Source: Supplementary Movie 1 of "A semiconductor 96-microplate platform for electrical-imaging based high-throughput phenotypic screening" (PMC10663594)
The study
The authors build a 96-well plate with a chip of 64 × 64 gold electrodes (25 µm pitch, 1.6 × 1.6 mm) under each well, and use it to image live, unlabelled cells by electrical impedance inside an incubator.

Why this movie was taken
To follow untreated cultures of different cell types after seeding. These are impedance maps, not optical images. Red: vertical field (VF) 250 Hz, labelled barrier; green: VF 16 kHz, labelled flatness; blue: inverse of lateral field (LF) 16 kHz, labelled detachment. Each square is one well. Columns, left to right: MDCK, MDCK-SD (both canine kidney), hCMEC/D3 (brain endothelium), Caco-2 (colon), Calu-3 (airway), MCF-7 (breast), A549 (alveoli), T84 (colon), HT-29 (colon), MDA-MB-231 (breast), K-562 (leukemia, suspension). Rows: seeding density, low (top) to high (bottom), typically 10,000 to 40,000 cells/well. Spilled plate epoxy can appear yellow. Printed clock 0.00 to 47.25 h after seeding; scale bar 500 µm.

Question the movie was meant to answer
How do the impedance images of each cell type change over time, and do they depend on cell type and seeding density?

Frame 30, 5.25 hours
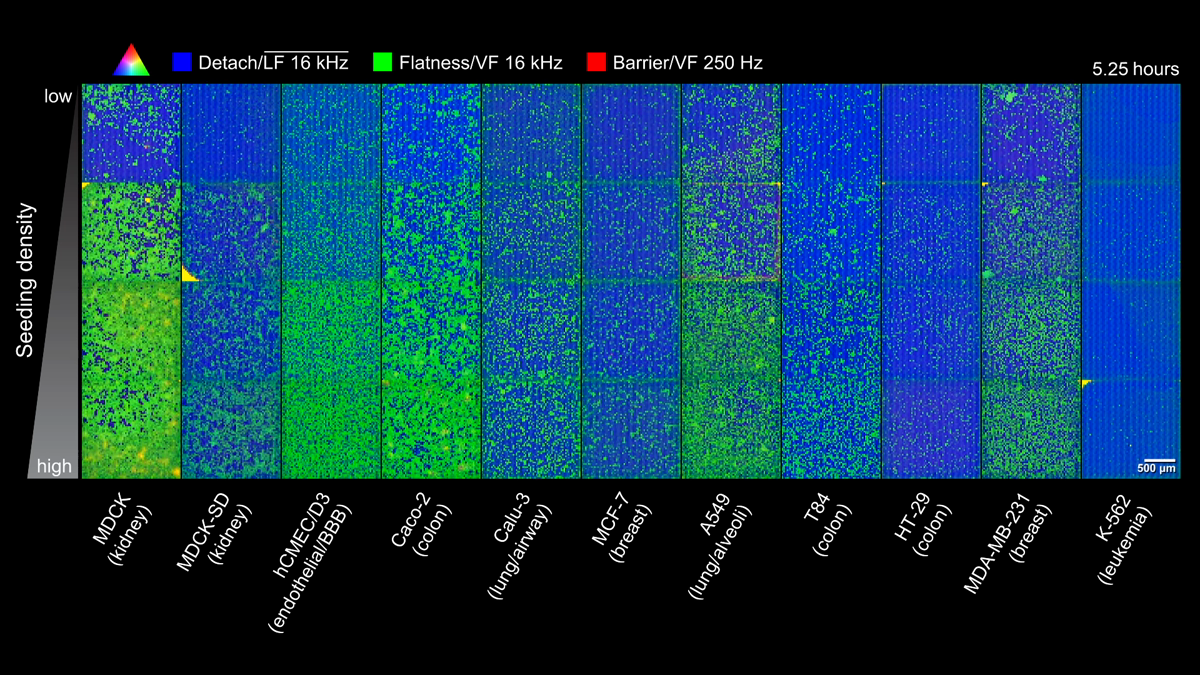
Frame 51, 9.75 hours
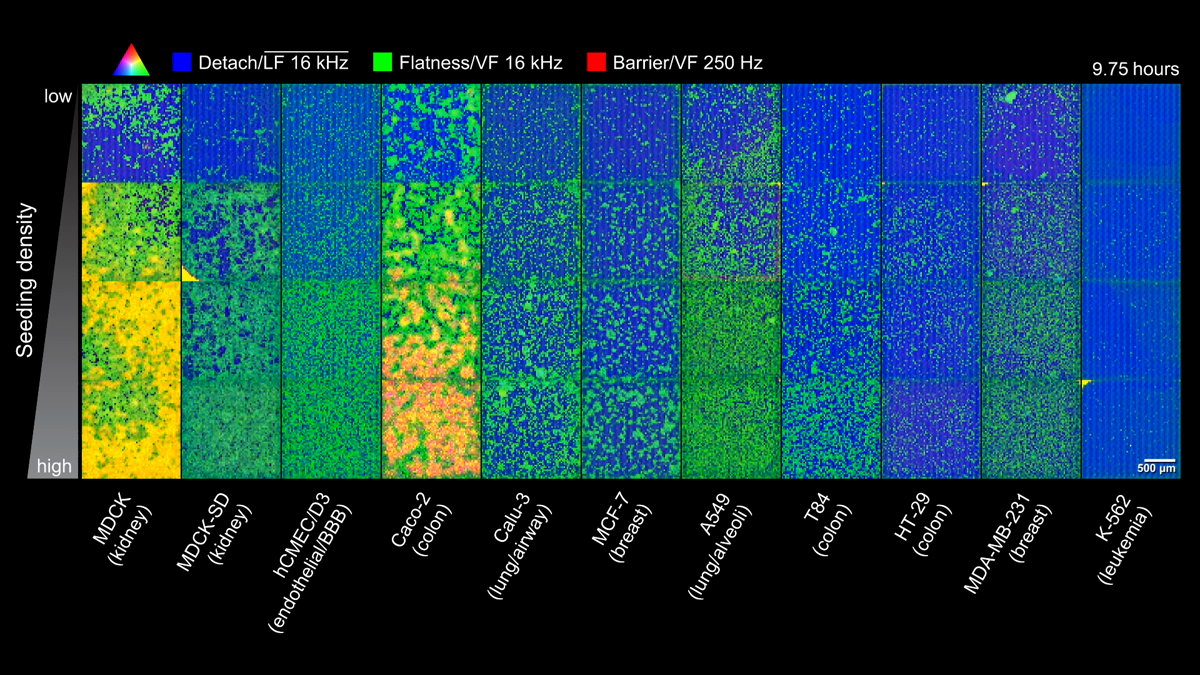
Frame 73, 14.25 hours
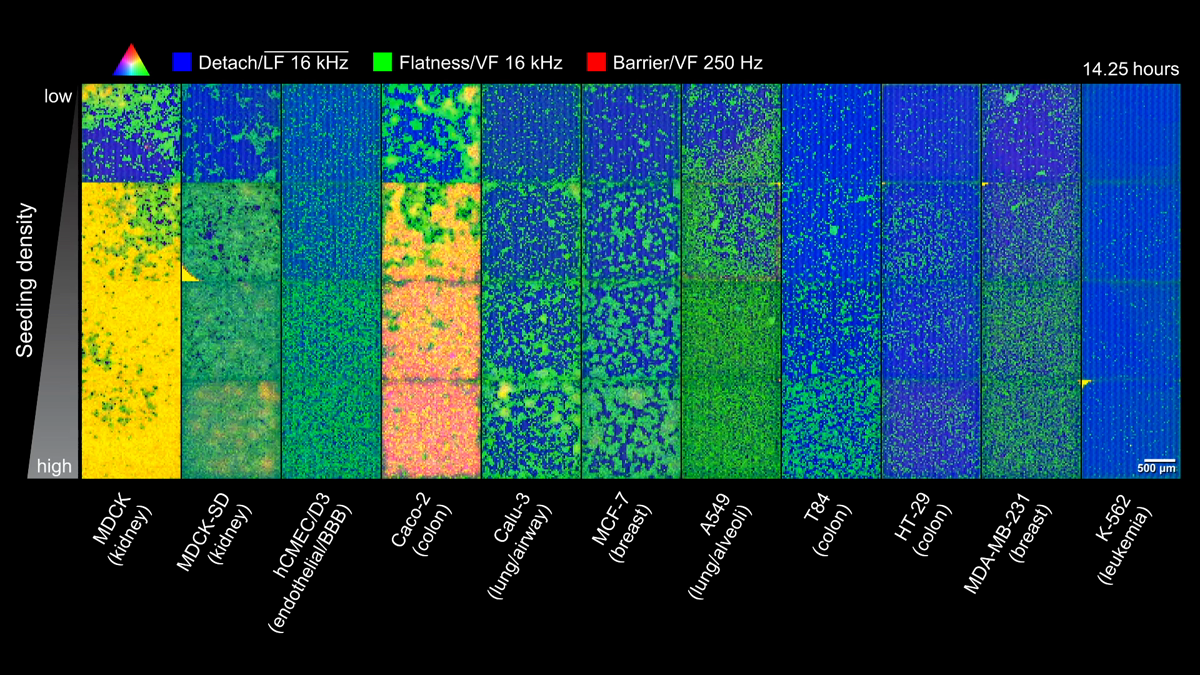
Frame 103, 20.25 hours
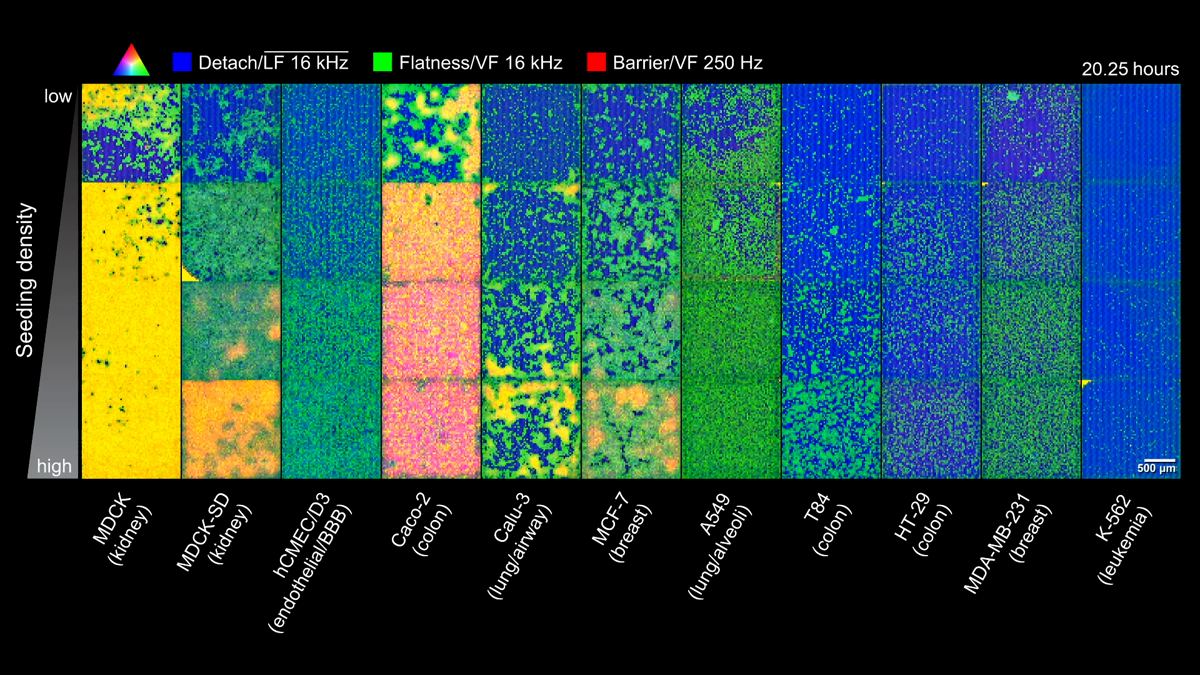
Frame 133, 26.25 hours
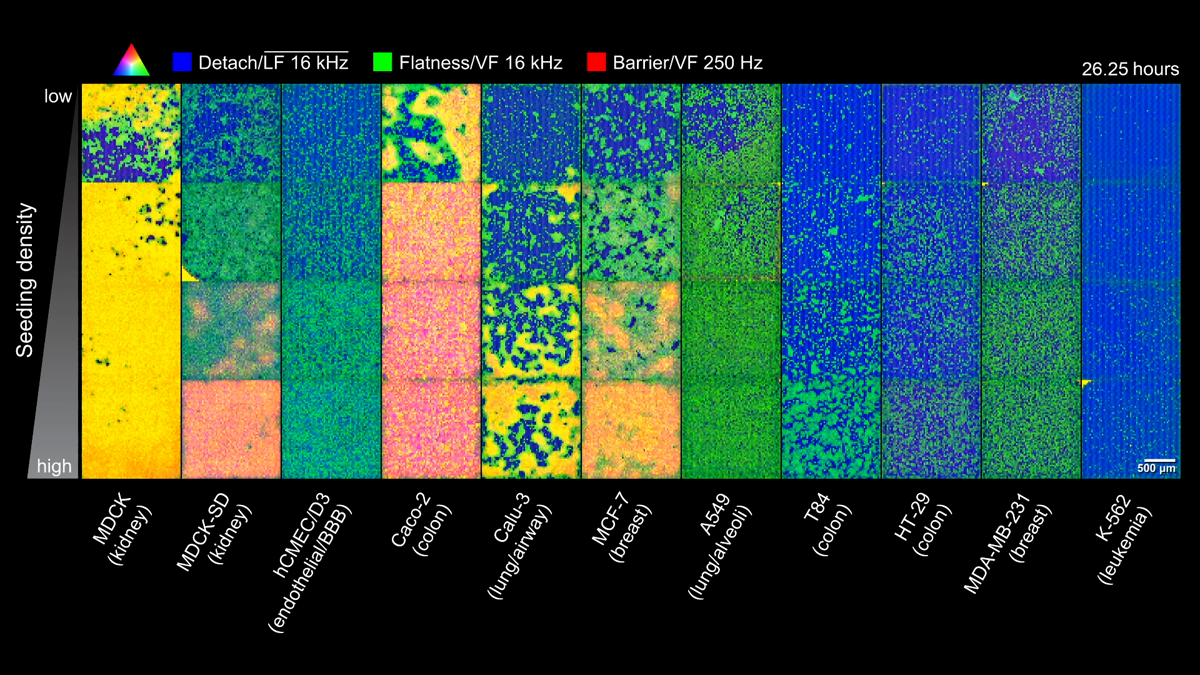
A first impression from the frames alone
The MDCK loss of relative flatness seems to replay the map of gap closure many hours later. In the frames, the densest MDCK well seals first along its lower and right margins, and its flatness-to-detachment shift starts in the lower right corner at about 24 h. In the second-densest well, the last holes sit at the left edge until about 32 h, and the only patch still flat at 45-47 h lies at about the same place. In the second-sparsest well, the shift starts away from the corner that held the last holes. Inference: each region matures on a local clock set by time since closure or by local cell number, so the sheet keeps a memory of seeding for a day or more. The notes describe the shift as packing but do not link its path to the closure map.

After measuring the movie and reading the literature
Kidney sheets tend to lift where they sealed first
In sheets of dog kidney cells, patches that sealed first in the first half day tend to be the first to lose their flat, tight contact a day or so later, clearly in three unevenly seeded wells but only weakly in an evenly seeded plate.

Untested first: cell number, height and fluid beneath the sheet were not measured, and no gap was made on purpose, so what follows is correlation.

MDCK kidney cells seal into a sheet within about half a day and later change again: the 16 kHz vertical signal falls and the sheet reads as less attached. In 3 of 3 denser wells, the local time of this fall follows the local time of sealing (rank correlations 0.49, 0.72, 0.89). In the second-densest well the last gaps and the last flat patch overlap by 78%, but only by 20% and 28% in the other two. In the densest well the change moves from the bottom at about 24 h to the top at about 37 h.

Much of this is a smooth gradient. Removing a quadratic surface leaves 0.26-0.39, above shifted-map limits but barely so in the sparsest of the three. Rotated or mirrored closure maps do nearly as well or better. One well loses the detrended signal when blue onset is used instead.

The second MDCK movie repeats it weakly: 29 of 33 wells are positive, median 0.33, and 26 of 33 after detrending, median 0.14. Matched maps beat swaps between wells of the same plate row. But the nine media and DMSO wells alone give 6 of 9 positive, median 0.09; they beat swaps at the main threshold and not at a stricter one. Most of the strength comes from 18 decitabine and dexamethasone wells in rows F-H, and from wells that closed more unevenly. Late patches lag by a median 2.2 h.

A clock set only by time since closure fails: patches closed at 8 h shift at about 42, 39 and 30 h in progressively denser wells. Local cell number, perhaps with elapsed time, fits better. Against a simple number account, early coverage adds nothing once closure is known in the second movie; that may only show that coverage is a crude count. The authors assign the fall to water transport; the maps cannot separate this from packing.

The paper reports that the transition depends on plating density, as well averages; I found no within-well link in the passages and figures opened. The nearest study shows MDCK architecture differing between regions of one well and maturing with both time and density. What is left as new is following the same patches live. The finding is an expected effect made visible, and a caution that patchy detachment timing partly reflects seeding.

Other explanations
1. Fixed delay since closure (about 0.05 as sole cause): patches closing at 8 h shift at medians 41.6, 38.8, 29.9 h in wells 2, 3, 4; slope is 2.15 in well 4, 1.07 in well 3, median 0.74 in Movie 2. Well 3's slope fits, the rest do not.
2. Time since closure acting together with density (about 0.15): fits the occupancy-controlled correlations; cannot be separated from better-measured cell number.
3. Fixed edge-to-centre, plate-position or chip gradient (about 0.1 as main cause): carries much of the raw signal (rotated maps; same-row swaps still average 0.08-0.10). Against: matched beats same-row swaps at all four measures for all 33 wells (p 0.004 or less); baseline frame-1 signal does not explain it. For: in media and DMSO wells alone the advantage fades at a stricter threshold (raw p=0.053, detrended p=0.27).
4. Medium or compound addition: no plate-wide jump in main-movie MDCK at 20-30 h (Caco-2 jumps at 23.2 h). In Movie 2 additions at 27 h precede nearly all shifts and may compress timing.
5. Packing or height instead of fluid transport: not separable here.
6. Colour clipping: red and blue saturate, green does not; the paper's raw traces show the same fall.

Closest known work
Nearest: PMC10092640 (opened, passages): MDCK architecture varies between regions of one well, correlates with local density, and mature layers are a product of both time and density. Left as new: the same patches followed live from closure to a later impedance change. PMC10663594 (source, opened): same transition and its between-well density dependence; no within-well link found. PMC6237340 (opened): uneven seeding is common and later stem-cell differentiation mirrors it; other cells and endpoint. PMC7498264 (opened): expanding epithelial sheets remember initial size; other geometry. PMC10690596 (opened): MDCK domes in highly confluent sheets; no timing map. PMC9050750 (abstract only): kidney cells pump fluid apical to basal.

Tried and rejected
Fixed-delay clock. Baseline chip signal (no consistent relation). Other cell lines as replicates: rho is high in many wells, but the second threshold often falls within hours of barrier onset, so the times are not independent and are not counted; one, MDCK-SD well 2, is null (-0.02). Blue onset: supports well 4 (detrended 0.45) but not well 3; in Movie 2 supports 27 of 33 raw. Threshold 175 in Movie 2: 27 of 33 raw, 24 of 33 detrended, but not significant in media and DMSO alone. Drug wells: 1 µM anisomycin and middle-dose vinblastine largely suppress the shift; two of three 1 µM gefitinib wells are negative (-0.20, -0.26); 0.2 µM cytochalasin D near zero; none pooled. Needed but impossible here: nuclear counts, cell height, fluid volume, an induced fresh gap. Literature: no matching map among returned titles.

